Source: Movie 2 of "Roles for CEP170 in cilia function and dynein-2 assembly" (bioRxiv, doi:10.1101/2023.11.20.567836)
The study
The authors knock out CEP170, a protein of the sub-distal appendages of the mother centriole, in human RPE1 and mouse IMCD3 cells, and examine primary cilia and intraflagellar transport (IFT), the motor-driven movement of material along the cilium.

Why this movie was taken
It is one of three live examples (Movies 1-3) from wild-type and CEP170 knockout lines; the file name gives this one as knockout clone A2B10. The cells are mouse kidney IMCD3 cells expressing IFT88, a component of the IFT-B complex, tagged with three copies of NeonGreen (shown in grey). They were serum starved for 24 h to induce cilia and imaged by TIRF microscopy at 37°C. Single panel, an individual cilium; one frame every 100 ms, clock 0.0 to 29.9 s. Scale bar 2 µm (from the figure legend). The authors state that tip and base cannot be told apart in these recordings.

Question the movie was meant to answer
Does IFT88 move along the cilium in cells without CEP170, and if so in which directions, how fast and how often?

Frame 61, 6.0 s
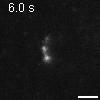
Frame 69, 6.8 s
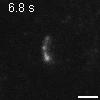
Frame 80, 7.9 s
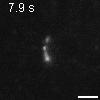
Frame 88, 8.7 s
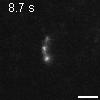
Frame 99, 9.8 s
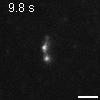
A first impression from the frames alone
IFT88 repeatedly accumulates at one mid-shaft site, then leaves it, at times in both directions. Seen: an IFT88 focus forms at the bend by about 5.4-6.0 s, rebuilds from 9.1 s until it outshines the large end pool at 9.8-10.2 s, and disperses at 10.7-12.0 s. One part runs to the weaker end while the other runs to the large pool. Foci return to nearly the same place near 12.6-14.2, 17.0 and 29.9 s. Known: IFT trains normally turn around at the ends, not at mid-shaft. Inference: the bend may be a conditional pause, crossing or turnaround site, perhaps where doublets end or the lattice is distorted. It may or may not depend on CEP170. A low point in the TIRF field could raise brightness there, but would not by itself send signal outward both ways.

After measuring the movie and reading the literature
Transport material lingers mid-cilium, then moves on
In one CEP170-knockout kidney-cell cilium, the transport protein IFT88 lingers for about 17 s at a mid-shaft bend, flares once when signal arrives from the weak end and probably the other end too, and then clearly leaves toward the weak end; a special turnaround site is not shown.

What fails first: I could not show that trains generally pause where they cross. Across three movies 7 of 32 crossings fall on a standing focus, about 2.7 being expected by chance, and no movie exceeds its own chance maximum. The claim is limited to one flare in one cilium.

The first reader saw IFT88 gather repeatedly at a mid-shaft bend and leave both ways. A focus does sit at 1.5 µm along the curved axis, where curvature peaks. It outshines the large end pool between 9.0 and 10.6 s, its bleach-corrected signal rising from 38 to 70 and falling to 36. A streak then clearly runs to the weaker end (p=0.003). The branch toward the large pool is only borderline (p=0.060), so departure in both directions is half confirmed.

Two corrections matter. The site is one standing focus, linked from 0.3 to 17.4 s, with flares on top; afterwards the bend is little or no brighter than its neighbours, unlike a permanent trap. And the flare is preceded by inflow from the weak end (p=0.003, or 0.013 kept clear of the bend): brightness passes in order through positions 0.8, then 0.6-0.5 µm away and falls there while the bend peaks, which spilled light would not do. Inflow from the large pool is borderline (p=0.060). A synthetic kymograph needs a train from the weak end to resemble the real one.

The most economical reading, about even odds, is that trains from both ends overlapped on a stalled focus and moved on. A turnaround of material from the weak end is not excluded, and a change of height in the TIRF field may have amplified the flare. The cause of the stall, the identity of the ends and any exchange are untested.

CEP170 cannot be blamed: the wild-type cilium has nine interior dwells of 1.5-2.5 s and the other clone four up to 6.3 s, with one cilium per line.

The preprint already plots this event in Fig 4B, with node and tipward branch, but the passages found report only velocities and counts; Fig 3 measures only tip and base. In print, olfactory cilia show stalling, mid-cilium reversal and collision, and IMCD3 cilia contain stationary IFT88. What is left is one clear example of a known kind. Photoconverting the focus, a height marker, and mapping dwells in the roughly 100 cilia per line already recorded would decide it.

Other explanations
1) Height (TIRF) change brightening the bend. For: the bend rise exceeds losses elsewhere, the bend stops being bright after 17.5 s, and the ridge shifts up to about 0.7 px at single rows. Against: ordered inflow and a moving exit streak. Sole cause about 0.1; contributor about 0.4. No marker, so untested.
2) True mid-shaft turnaround: signal entering from the weak end and leaving back to it is the best-supported pair of arms (p=0.003 each), so a reversal of that material is not excluded. About 0.2.
3) Chance overlap of ordinary traffic with an unrelated standing aggregate: compatible with the crossing counts and a form of the best explanation rather than a separate event.
4) Membrane adhesion at the bend arresting trains, as in Chlamydomonas (PMC3679542): about 0.1, untested.
5) Doublet ends or lattice distortion at the bend: about 0.05; a permanent trap should persist, but the bend is unremarkable at 20-25 s.
6) CEP170 dependence: not supported; WT also pauses, one cilium per line.

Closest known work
Nearest: PMC4284812 (opened), mouse olfactory cilia, IFT88/IFT122 by TIRF: stalling/restarting, mid-cilium direction reversal, fusion/fission and rare anterograde-retrograde collision/fusion. Same behaviours. Left as new here: only one long standing focus at a bend in an IMCD3 primary cilium, with a flare.
PMC5451262 (opened): IFT88-YFP in IMCD3 cilia 'also present in stationary aggregates', which already covers the standing focus; no flare described in the passages read.
PMC11770126 (opened): Chlamydomonas VashL mutants, all stoppages coincide with crossings, not every crossing stops a train; here I could not show that link.
PMC3679542 (opened): adhesion-linked pauses in Chlamydomonas.
PMC5331336 (opened): C. elegans dynein pauses and turns along the cilium, no hotspot; single motors.
PMC4171540, PMC3736543, both opened: IMCD3 cilia; no pause analysis in the passages read.
PMC11112123 (opened): published version of the source.

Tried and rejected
Crossing-causes-pause as a general rule: not supported (7 of 32). My first null used fewer shuffles, a coarser speed grid and a different time window; the matched null weakened the pool-side arrival. Bend spill-over as the source of weak-end inflow: rejected by timing. Saturation and duplicate frames rejected. Bleaching about 1.7 %/s, corrected. Whole-cilium sideways drift: bend x stays within 43.9-44.4 px. Direction filter alone as proof: it smears, so checked with synthetic data. Its synthetic match is qualitative. Speed fits lie in preset corridors and are biased; they disagree for the weak-end inflow line (0.25-0.30 against the 0.5 µm/s line used), and the 25 s fit failed (r=-0.38). Knockout-specific pausing rejected as a claim.

